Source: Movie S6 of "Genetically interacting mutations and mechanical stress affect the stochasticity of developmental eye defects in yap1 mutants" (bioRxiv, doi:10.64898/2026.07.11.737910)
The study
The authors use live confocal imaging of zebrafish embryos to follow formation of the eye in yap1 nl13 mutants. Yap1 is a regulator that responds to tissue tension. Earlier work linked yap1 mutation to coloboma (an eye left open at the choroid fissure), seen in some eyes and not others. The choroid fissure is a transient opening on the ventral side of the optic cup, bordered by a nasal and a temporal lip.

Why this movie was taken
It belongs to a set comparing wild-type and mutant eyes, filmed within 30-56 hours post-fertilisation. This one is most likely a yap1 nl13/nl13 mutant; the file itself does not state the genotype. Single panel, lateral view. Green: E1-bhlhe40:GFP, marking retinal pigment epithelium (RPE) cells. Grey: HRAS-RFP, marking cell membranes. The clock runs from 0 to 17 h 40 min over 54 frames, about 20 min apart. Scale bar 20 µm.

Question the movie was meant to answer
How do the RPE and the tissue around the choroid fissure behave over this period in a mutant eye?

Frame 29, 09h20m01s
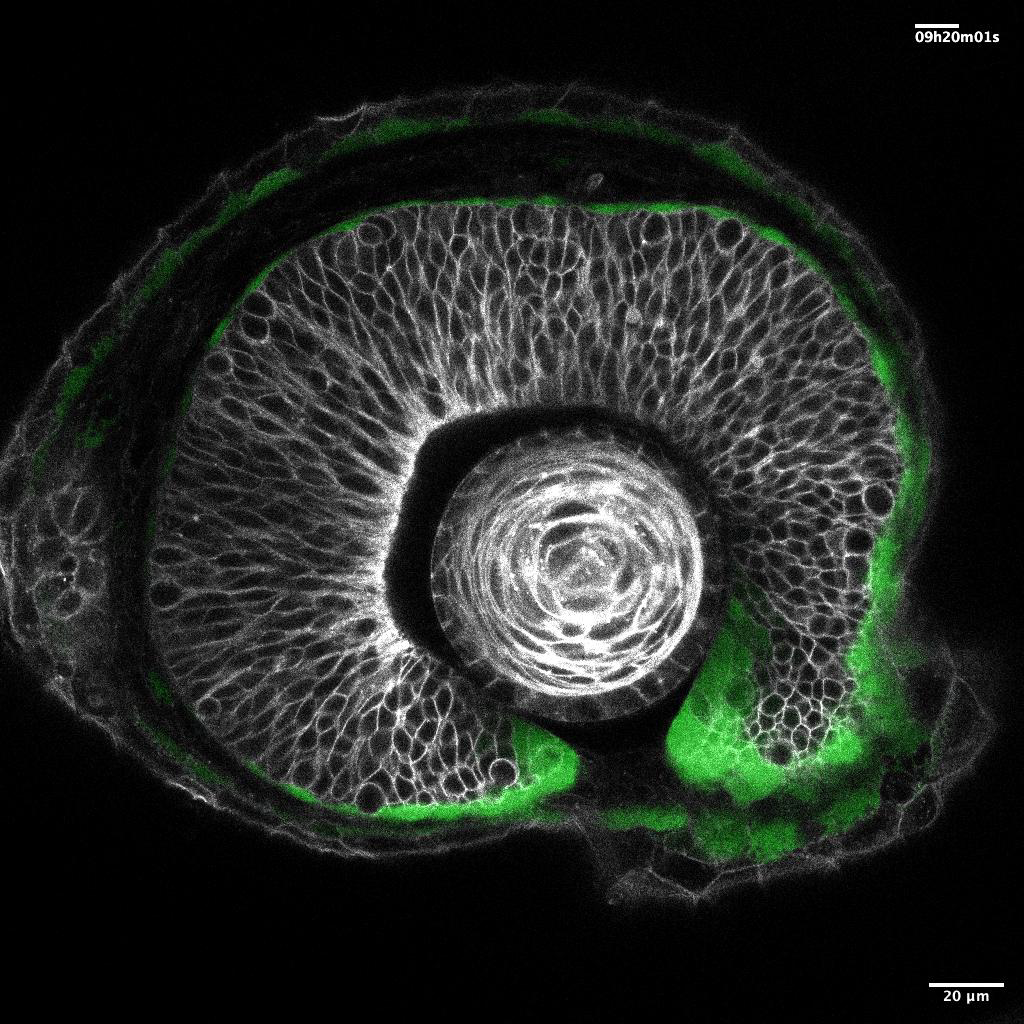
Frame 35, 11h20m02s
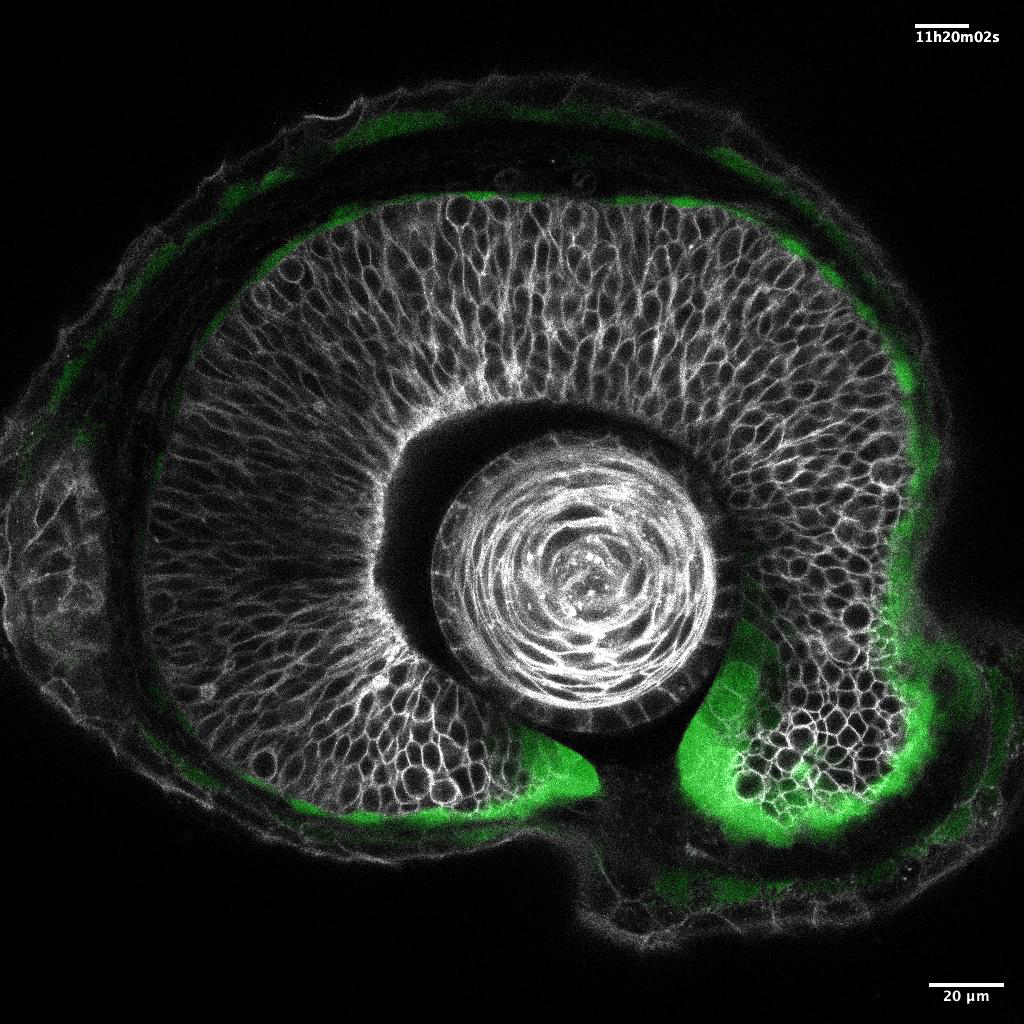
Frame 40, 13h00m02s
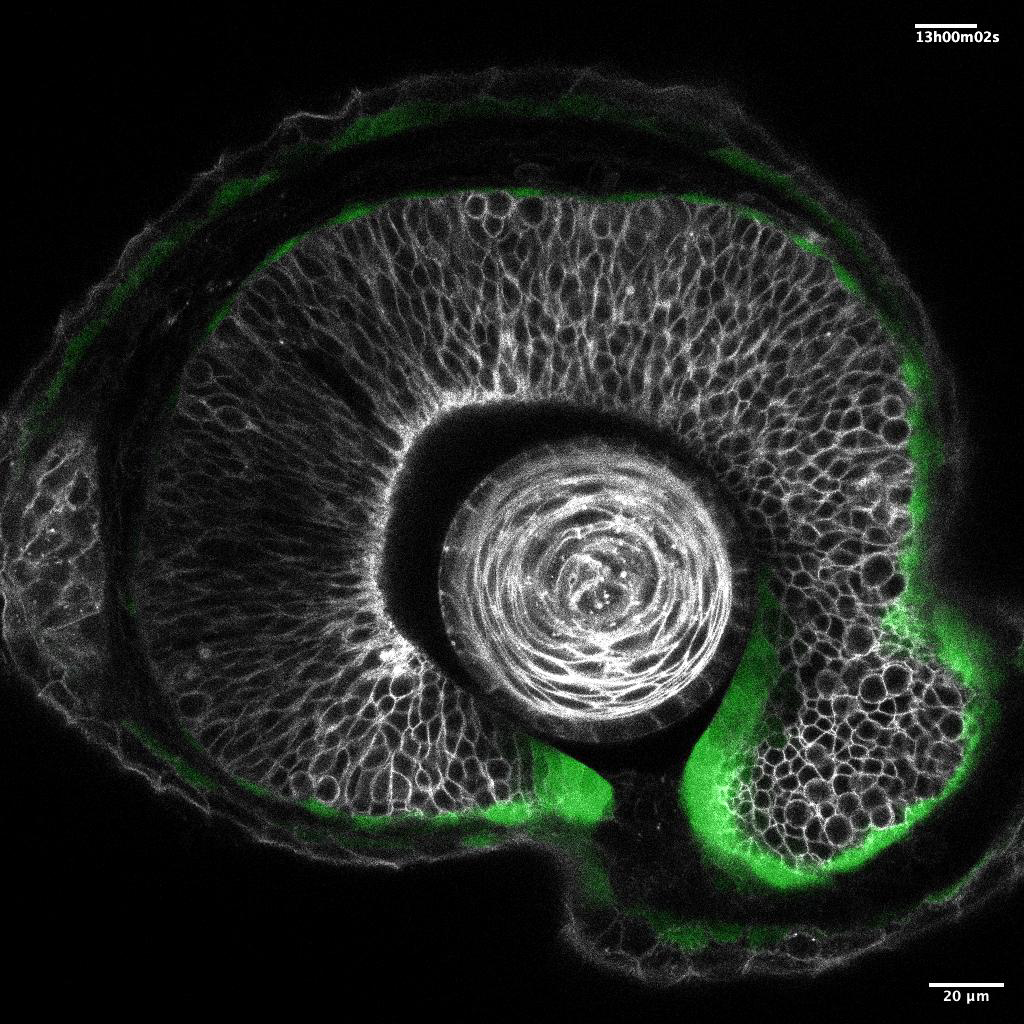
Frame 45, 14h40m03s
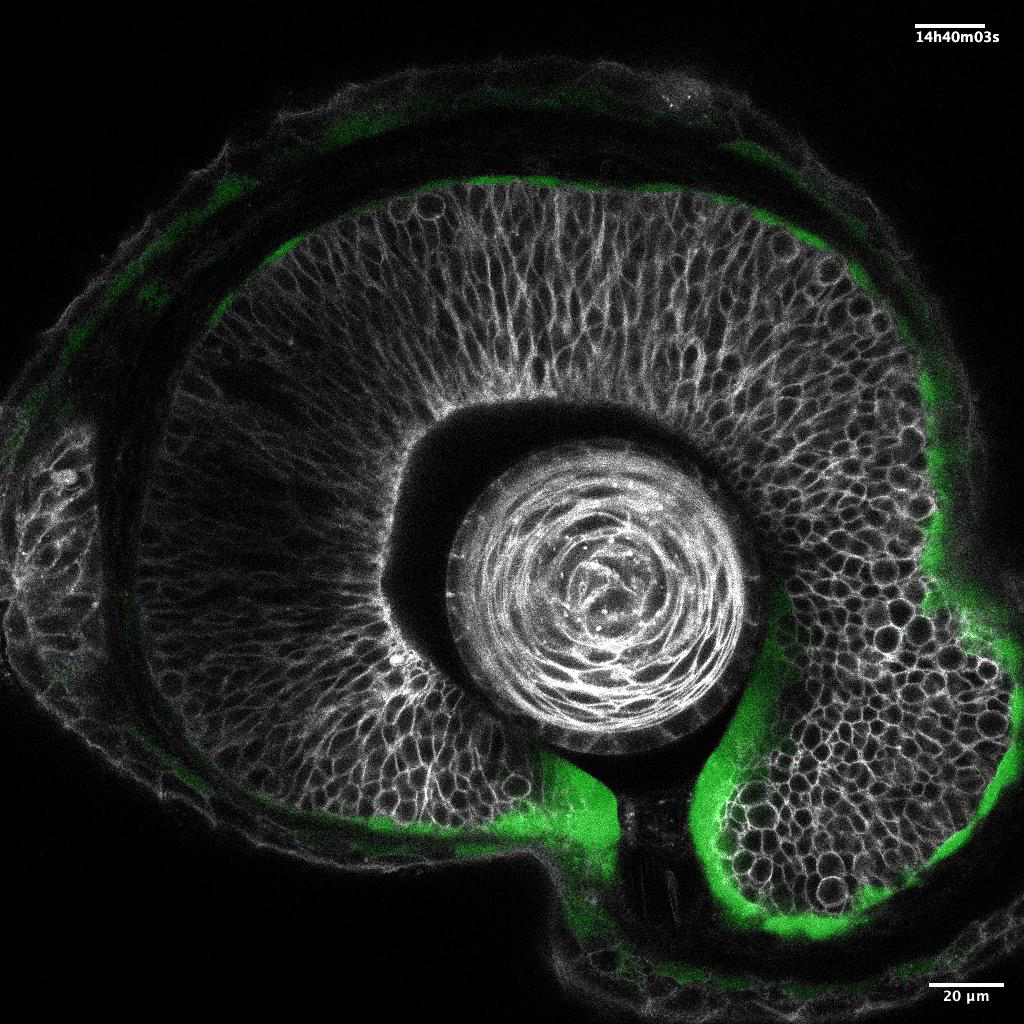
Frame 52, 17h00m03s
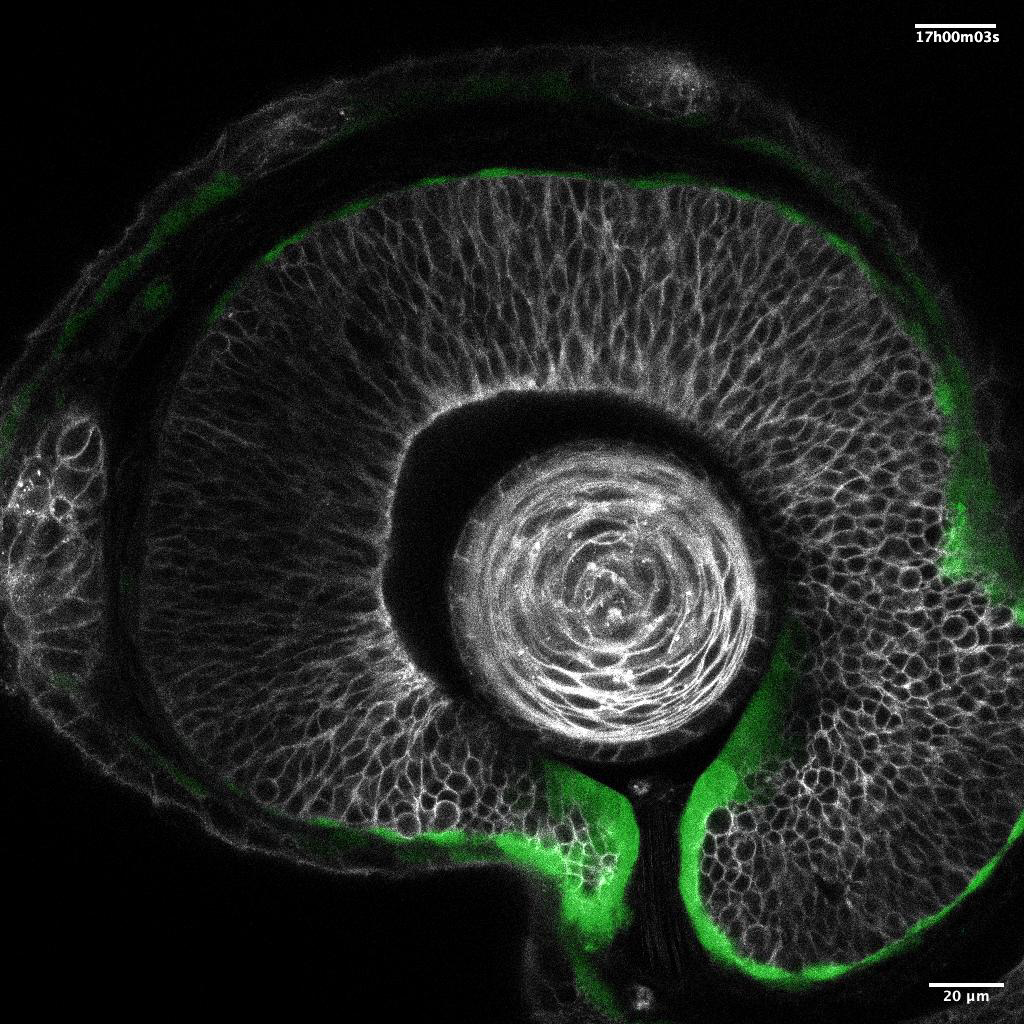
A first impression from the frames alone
One lip grows into a large ventral retinal lobe that runs beside the fissure instead of across it. Seen: from about 8 h the thicker lip extends ventrally by tens of micrometres while the gap hardly changes for hours, and its partner does not grow in the same way. The reporter-positive layer stays wrapped around it. Inference: retinal growth or epithelial flow continues but is directed along the fissure axis, so the defect may lie in steering or restraining growth rather than in making tissue. The notes report a similar lobe in the other likely mutant. A plane travelling through a curved lip could produce part of it.

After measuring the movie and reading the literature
Mutant eye bulges beside its unclosed fissure
In both mutant fish eyes examined, but not in the one eye that closed, a dome of retina appears below the lens on one side of the open fissure; the authors' own figure shows it, and because it is a dome crossing a single optical slice the movie cannot show that one lip grew in a wrong direction.

The tests that would decide the first reader's claim, 3D volume and cell tracks, could not be run: the movie is one optical slice every 20 min, and cell motion could not be followed. Growth direction and 'steering' are therefore untested.

The vertebrate optic cup closes ventrally when its nasal and temporal lips meet. In this mutant eye they do not, and a lobe appears below the lens. The lowest point of the thicker, probably temporal lip stays about 50 µm below the lens centre for 7 h, then descends to 92 µm by frame 47 and 103 µm by frame 54, while a notch dorsal to it keeps its radius to frame 40. Lobe and notch occur in 2 of 2 mutant eyes and 0 of 1 closing eye.

Two parts of the description need correction. The gap is flat only from 5 to 11 h, at 19-21 µm, and falls to 10 µm by 17 h. And from about 14 h the other lip extends too, so the lips differ largely in timing. Ventral reach by itself is not abnormal: in the wild-type eye the same lip descends from 81 to 96 µm by 12 h.

How the lobe appears limits what it means. First the skin is cut face-on, then a green sheet, then small polygons of retina (S7). Radial alignment of cells in that sector falls from 0.48 to about zero, and falls dorsally as well. This is what a dome passing through a slice looks like, whether it swells into the plane or the eye drifts or tilts.

The best explanation, about 70%, is a real bulge of poorly contained ventral retina viewed through a shifting plane. That is the authors' finding: 'rapid, ventrally directed rupture' in 4 of 7 imaged mutant eyes, with this lobe printed in Fig. 3B, ascribed to a weak RPE. A yap1;wwtr1 study, PMC13015408, reports extension of the temporal edge past the nasal edge in fixed eyes.

One small detail remains. The authors infer rupture of the RPE, but in this one eye the green margin of the lobe has no break above 1.0 µm in 13 of 14 traced frames (34-47), and one of 8 µm in frame 47, by a measure that finds the open fissure and erased arcs. It covers one plane, depends somewhat on end point and threshold, and could not be repeated in S7. The sheet is patchy when cut face-on, and green cells need not all be RPE. The existing stacks could show whether the shell stretches before it tears.

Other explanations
(1) Only plane travel or eye tilt across a normally curved ventral retina, about 20%. For: en-face layers, alignment loss also dorsally, near-normal final reach; S5 alignment also dips, 0.69 to 0.35 and back to 0.7. Against: notch and stepped skin in 2 of 2 mutants and 0 of 1 closing eye; fissure stays open.
(2) Growth or epithelial flow steered along the fissure (first reader), about 10%. For: lengthening in section. Against: outside-in order is not what in-plane elongation gives; the gap later narrows and the other lip follows. Flow itself untested: real frame pairs correlate only 0.28-0.76 although a synthetic shift is recovered.
(3) Head lifting off the yolk, or agarose restraint. Not excluded, may act together with the bulge. A yolk-like edge leaves the field by about frame 20 (montage), but S5 has a similar structure and closes.
(4) Fissure cells turning into retina, as reported for yap1;wwtr1. Low but untested: no fate marker here; the lobe is continuous with the retina and carries the reporter.
(5) Display or intensity artefact: rejected; frames 11 and 20 are dim, no repeated frames.

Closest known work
Nearest: source preprint 10.64898/2026.07.11.737910 (opened): same eyes, same bulge, called collapse or rupture.
PMC13015408 (opened): yap1;wwtr1 mutants. Same: fixed sections show 'what appears to be extension from the temporal edge of the OC past the nasal edge', ntn1a often extends ventro-temporally, retina-like tissue overgrows the fissure. Differs: stronger genotype, no live imaging, fate change as cause. It already gives precedent for the side bias.
PMC4582179 (opened in part): first description of nl13 coloboma, with ventral RPE deficits, which speaks against a lasting intact layer; suggests mechanical disruption. No live lobe.
PMC12183768 (opened in part): mouse Shroom3, misaligned margins; its fold bends inward after fusion, only loosely similar.
PMC5826230 (opened in part): normal closure; no lobe in passages read.
PMC6395882, PMC7215994: search hits only, not opened.
Left as new: only the order of the two lips in live eyes (2 eyes, by eye) and the continuous green margin (1 eye, one plane).

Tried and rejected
Block cross-correlation to follow cells: exact on a synthetic shift, 0.28-0.76 on real pairs, so no flow claim. Lip gap in S5 fails at the start and after the lips merge; not used. S7 gap only a trend, 14 to about 7 µm by 5 h. Automatic lowest green of the other lip picks up skin or the first lip; not used. S7 green-margin trace from frame 25 cuts across the shoulder and misses the lobe bottom; not used. Main-movie trace at frames 22-32 is unreliable where the sheet lies en face; at frame 34 it runs on the inner side of the green. Lens radius cannot separate growth from change of plane.

